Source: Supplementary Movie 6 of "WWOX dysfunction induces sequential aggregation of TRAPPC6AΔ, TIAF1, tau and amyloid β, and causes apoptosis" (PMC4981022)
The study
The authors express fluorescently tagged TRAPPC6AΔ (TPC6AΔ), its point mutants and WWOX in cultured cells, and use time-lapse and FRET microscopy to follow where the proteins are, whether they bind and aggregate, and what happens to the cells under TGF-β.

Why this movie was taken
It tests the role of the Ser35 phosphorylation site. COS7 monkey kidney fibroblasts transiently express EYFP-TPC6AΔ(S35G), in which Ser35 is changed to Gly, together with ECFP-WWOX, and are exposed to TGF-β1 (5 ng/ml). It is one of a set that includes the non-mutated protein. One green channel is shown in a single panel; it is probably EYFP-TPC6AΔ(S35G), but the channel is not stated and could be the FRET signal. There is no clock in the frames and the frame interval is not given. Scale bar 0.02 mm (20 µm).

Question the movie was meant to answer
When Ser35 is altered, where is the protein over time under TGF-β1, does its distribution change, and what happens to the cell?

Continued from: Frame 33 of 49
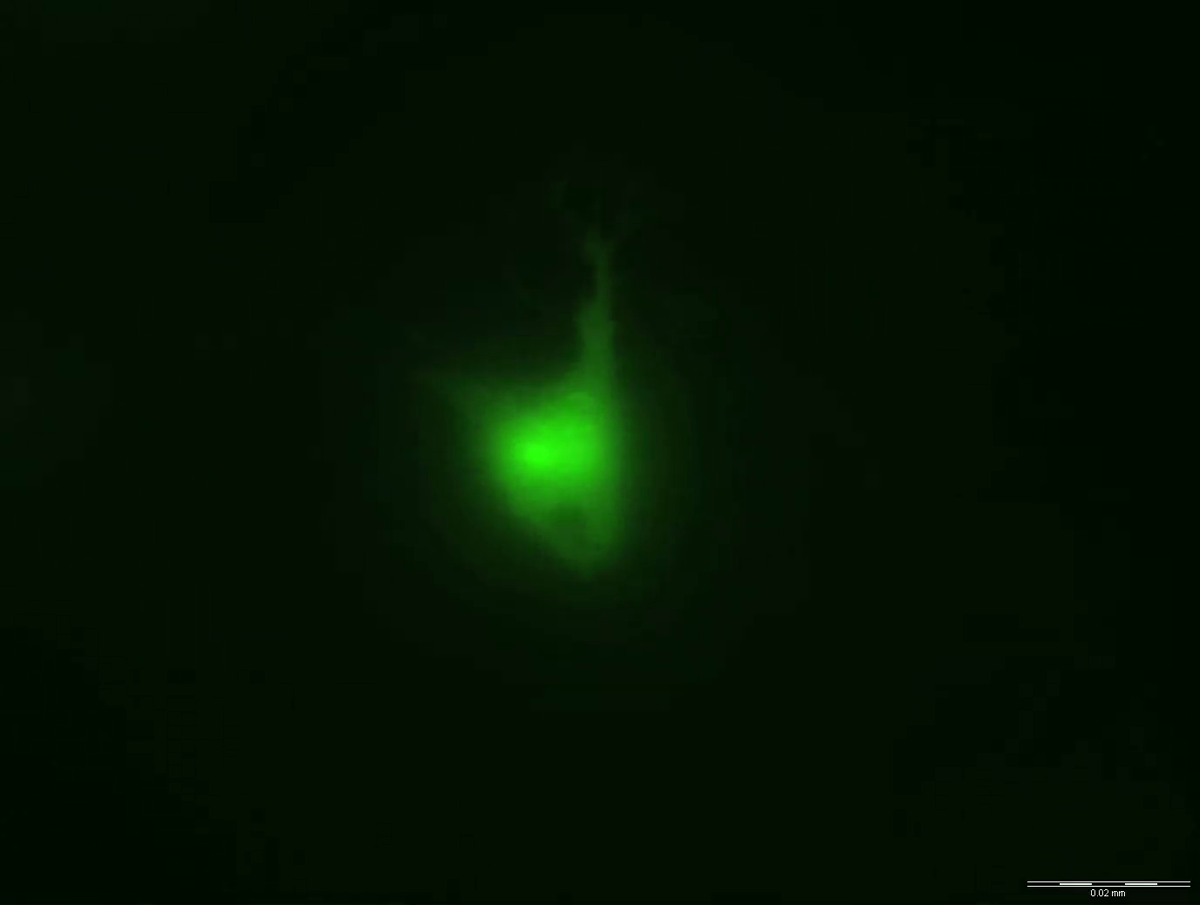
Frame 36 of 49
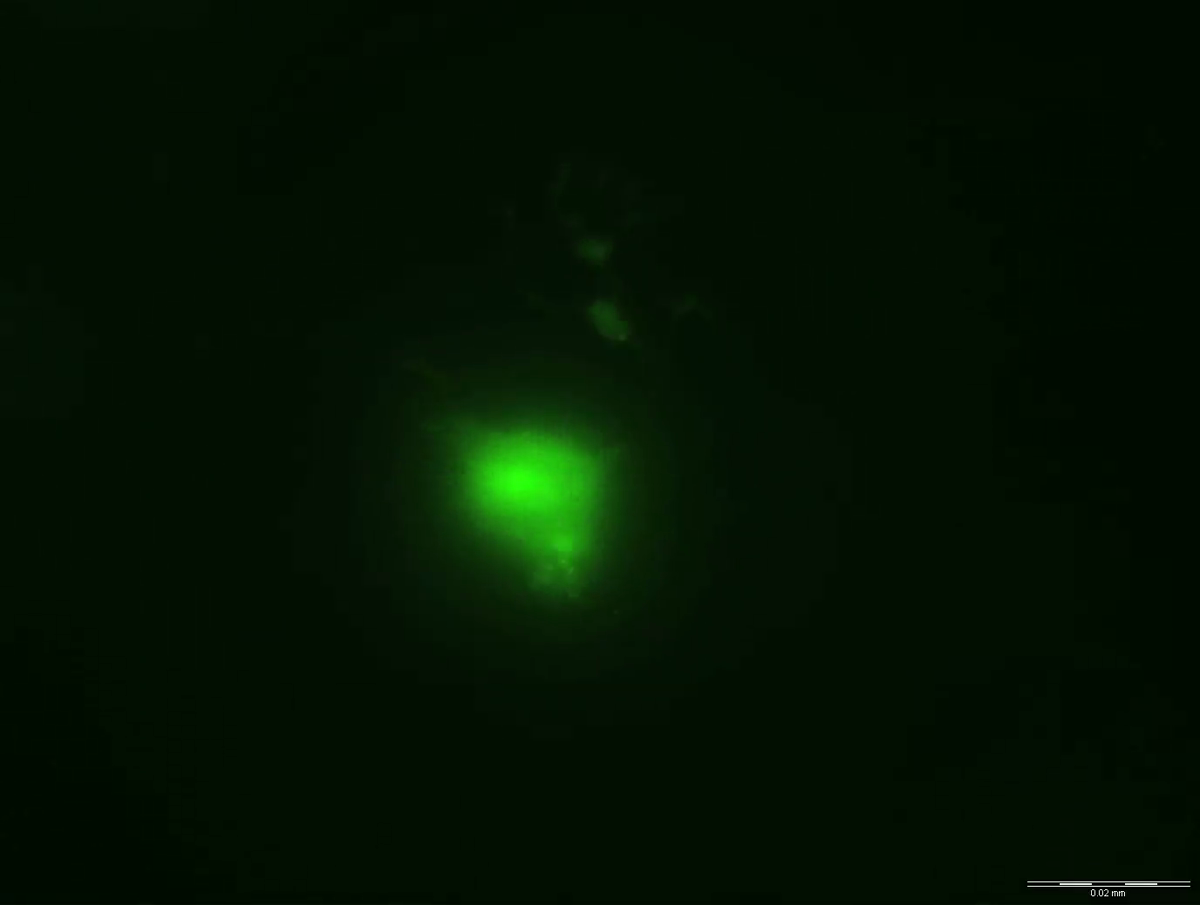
The cell breaks its far-side tether and leaves pieces of itself behind. The tether first thins into beads joined by fine strands, as stretched membrane tubes can do when tension rises or their actin support weakens. The link to the body then fades and is lost from view, leaving fragments of about 6 and 3 µm. They stay near the old adhesion site and still hold tagged protein, so their membranes have probably resealed. The larger one tilts once the pull is gone, while the nuclear region retracts another 5 µm.

The blunt tip becomes a knobbly cluster of roughly micrometre-sized bright and dark spots, and the vacuole is no longer distinct; it may have collapsed, fragmented or been hidden by the thickening cell. The spots could be small blebs, vesicles or the first protein aggregates.

The nuclear region remains brightest, but the surrounding cell body has also brightened and the nuclear edge is unresolved, so export cannot be judged. Shedding and possible blebbing make cell injury more plausible, without proving death.

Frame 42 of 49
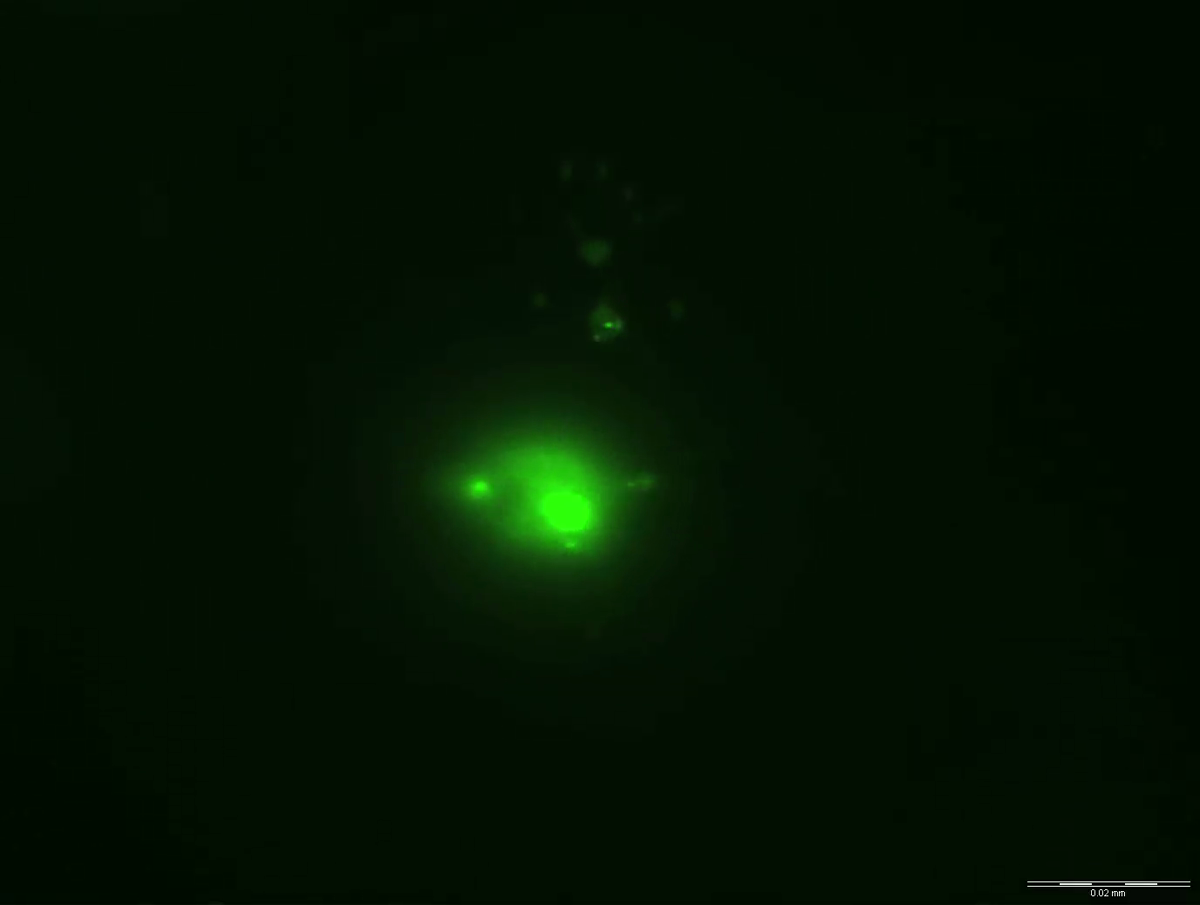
The cell now appears to be dying, as its tagged protein leaves the broad nuclear peak and gathers into compact bodies. A spot first brightens at the base of the knobbly tip, about 9 µm from that peak, and grows to about 6 µm as the tip draws in. Meanwhile the nuclear peak stretches into an arc running toward the spot. A second body, about 3 µm, condenses at the arc's other end, roughly 11 µm from the first, and the arc then fades into the growing main body. The nucleus may be collapsing and breaking up, carrying bound protein with it; alternatively, the mutant is aggregating. Aggregation would be less expected, because in neuroblastoma cells the S35G change largely abolished TPC6AΔ aggregation and caspase-3 activation [PMC4414138]. Without a DNA stain, the two cannot be separated.

The larger shed fragment rounds up and develops bright internal puncta. Its brightest point rises about threefold while its total signal barely changes and the fragment next to it stays uniform, so protein already inside is clustering and focus is an unlikely cause. The fragment probably contains no nucleus, so clustering does not require one. The cell body rounds to about 16 µm and stays bright, so its membrane has not grossly leaked. Neither outcome can yet be assigned to TGF-β1 or the Ser35 change.

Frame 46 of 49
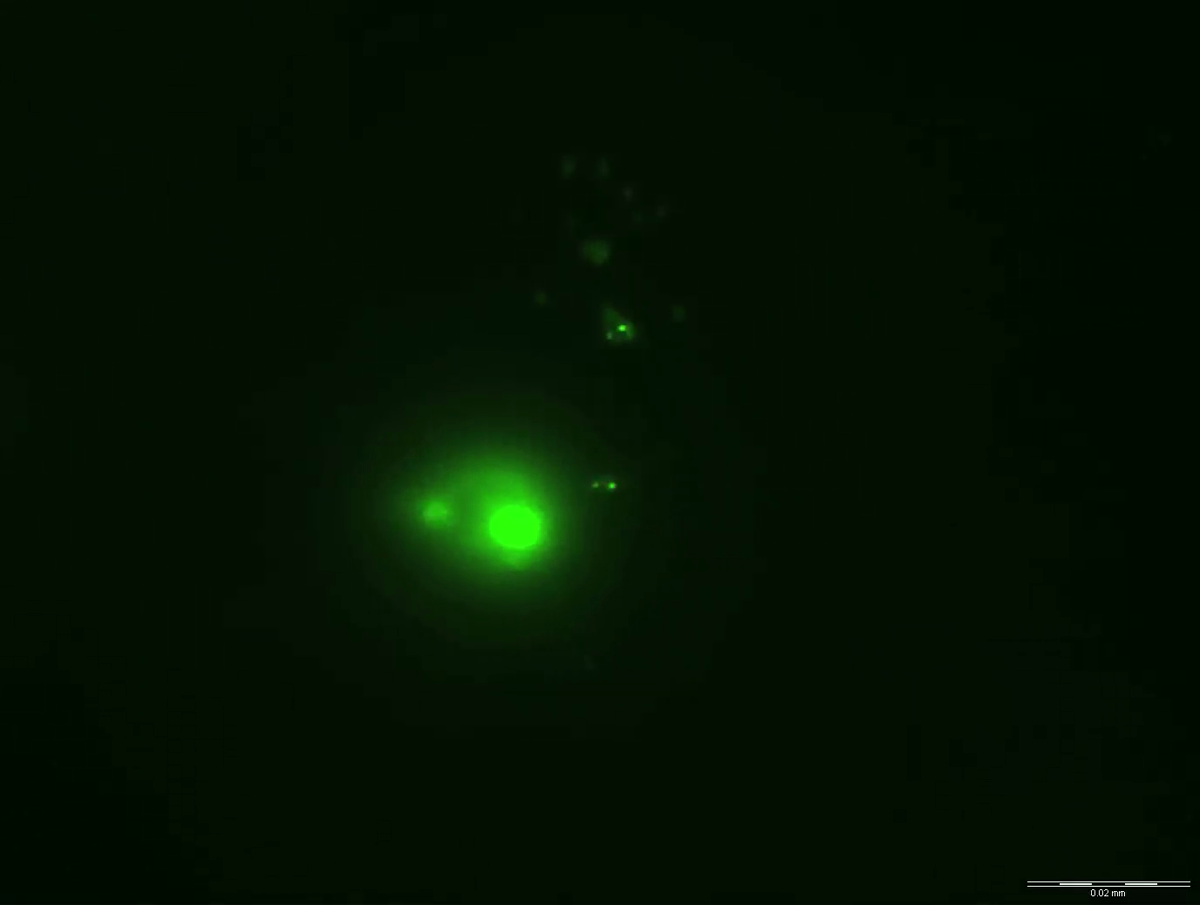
The cell appears only loosely attached now, and its tagged protein stays packed in the main compact body. That body, its smaller companion and the surrounding cytoplasm slide together by about 6 µm away from the shed fragments, most of which stay put, so this is movement of the cell, not stage drift. It could be passive rocking after adhesions fail as easily as active contraction.

The main body rounds slightly but stays about 6 µm across and does not split, which fits a condensed nuclear mass or one large aggregate. The companion blurs and dims, then partly sharpens again, so it is probably moving through focus and is only weak evidence of nuclear breakup.

A thin spike at the cell's edge loses its visible link to the body and resolves into a small fragment with two bright puncta. It moves about 4 µm along with the cell, so it is probably still loosely tethered. Puncta also brighten further in the larger shed fragment. This supports clustering of the protein outside the nucleus, on membranes or as aggregates. The retained cytoplasmic signal argues against gross membrane rupture.

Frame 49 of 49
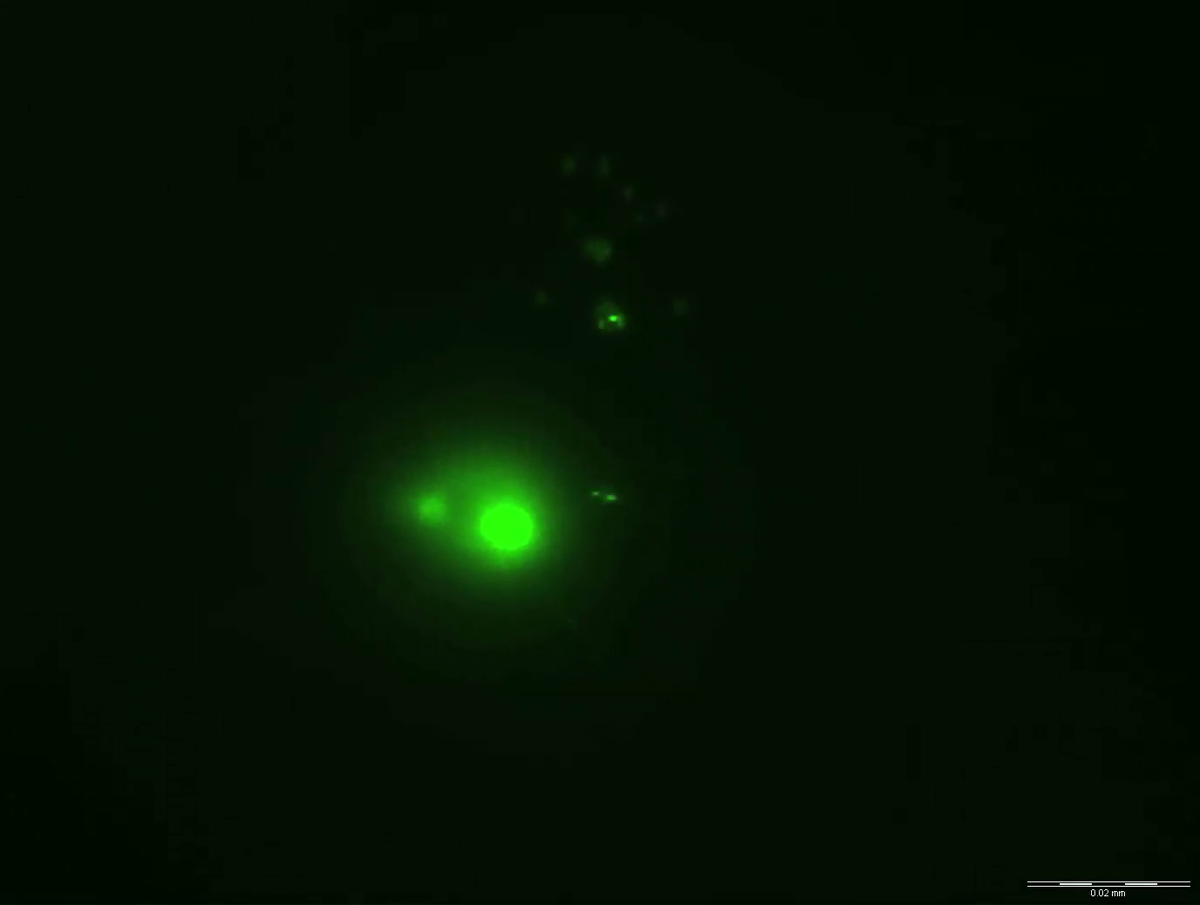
The cell has settled into a rounded, inactive-looking state, and its tagged protein stays where it collected. The main body remains about 6 to 7 µm across, undivided and by far the brightest. The companion and the surrounding cytoplasm keep nearly the same layout, shifting only about 1 µm. No process or margin is put out again, so recovery is unlikely and a dying cell is the better reading, though the dim cytoplasm is still retained and no rupture is seen.

The larger shed fragment draws in its small point and becomes rounder while keeping its puncta, and the two-punctum fragment tilts. Surface tension and loose attachment could explain both without active signalling.

Over the whole movie, the protein, probably TPC6AΔ(S35G), stayed mainly nuclear until the cell rounded and was never seen to fill the nucleoli-like patches. It ended in compact bodies that formed only after detachment, so clear export did not come first. Loss of aggregation by S35G in other cells [PMC4414138] leans toward nuclear condensation for the main body, but only a DNA stain could decide, and roles for Ser35 or TGF-β1 need the non-mutated and untreated controls.

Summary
TPC6AΔ is an aggregation-prone isoform of a vesicle-tethering subunit, and WWOX, a binding partner, is co-expressed to test whether it restrains it. No clock or interval is given, so times are frame numbers. At frame 1 the spread COS7 cell holds its tagged protein, probably EYFP-TPC6AΔ(S35G), in the nucleoplasm and out of nucleoli-like patches. Through frames 7–25 the cell retracts its margins and long process, its nucleus turns stepwise, and a vacuole swells to about 6 µm beside it, while the protein stays nuclear. At frames 30–31 adhesions appear to fail under contractile tension, and the cell compacts and brightens. By frames 33–36 it draws out a tether that beads and breaks, leaving labelled fragments behind. Over frames 37–42 the nuclear peak stretches into an arc and the protein gathers into two compact bodies, which persist to frame 49 without respreading. The cell is probably dying, by a route the movie does not identify.

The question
The movie answers partly. With Ser35 altered, the protein stays mainly nuclear under TGF-β1 while the cell remains attached (frames 1–30), and it is not seen to fill the nucleoli: the largest nucleoli-like patch stays darker than the nucleoplasm throughout. This fits work from the same laboratory, in which Ser35 phosphorylation is needed for TPC6A to reach the nucleolus [PMC4650446]. The nuclear-to-cytoplasmic ratio drifts only from about 4 to 3, which a thickening cell could explain as well as modest export. Once the cell rounds, the two compartments can no longer be separated (frames 31–36), and the protein then collects in a main body of 6–7 µm, a smaller companion and puncta in fragments (frames 37–49). The cell retracts, detaches, sheds fragments and probably dies. Because S35G largely lost aggregation and caspase-3 activation in neuroblastoma cells [PMC4414138], nuclear collapse may explain the main body better than aggregation. One cell, an unstated channel, no DNA stain and no untreated or non-mutated comparison here mean that neither Ser35 nor TGF-β1 can be shown to cause this.

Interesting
First, a vacuole grows beside the nucleus before detachment (frames 13–25, clear at 19). It could be a swollen endosome, lysosome or macropinosome, and so a sign of trafficking stress, but unlabelled vacuoles also lie beside nuclei in other movies of the set. I am confident it grows, but unsure of its identity or relevance. Dextran uptake, with Rab5 and LAMP1 markers, in mutant, non-mutated and untransfected cells would test this.

Second, a shed fragment that probably lacks a nucleus develops bright puncta (frames 37–49), while its total signal stays nearly constant and a neighbouring fragment stays uniform. The protein may therefore cluster without nuclear breakup, although crowded membranes or concentrated vesicles could look the same. I am confident that it concentrates, but not of the form. This is surprising for a mutant reported to aggregate poorly. Photobleaching recovery, a membrane dye and a tag-only control would distinguish these.

Third, the nucleus turns by roughly 100° in total while the cell retracts (frames 1–25), then narrows as the cell rounds. Unbalanced cytoskeletal pulling on its envelope could drive the turning. I am fairly confident of the turning, but not of its cause. Inhibiting dynein or myosin II, or disrupting LINC complexes, with and without TGF-β1, would test it.

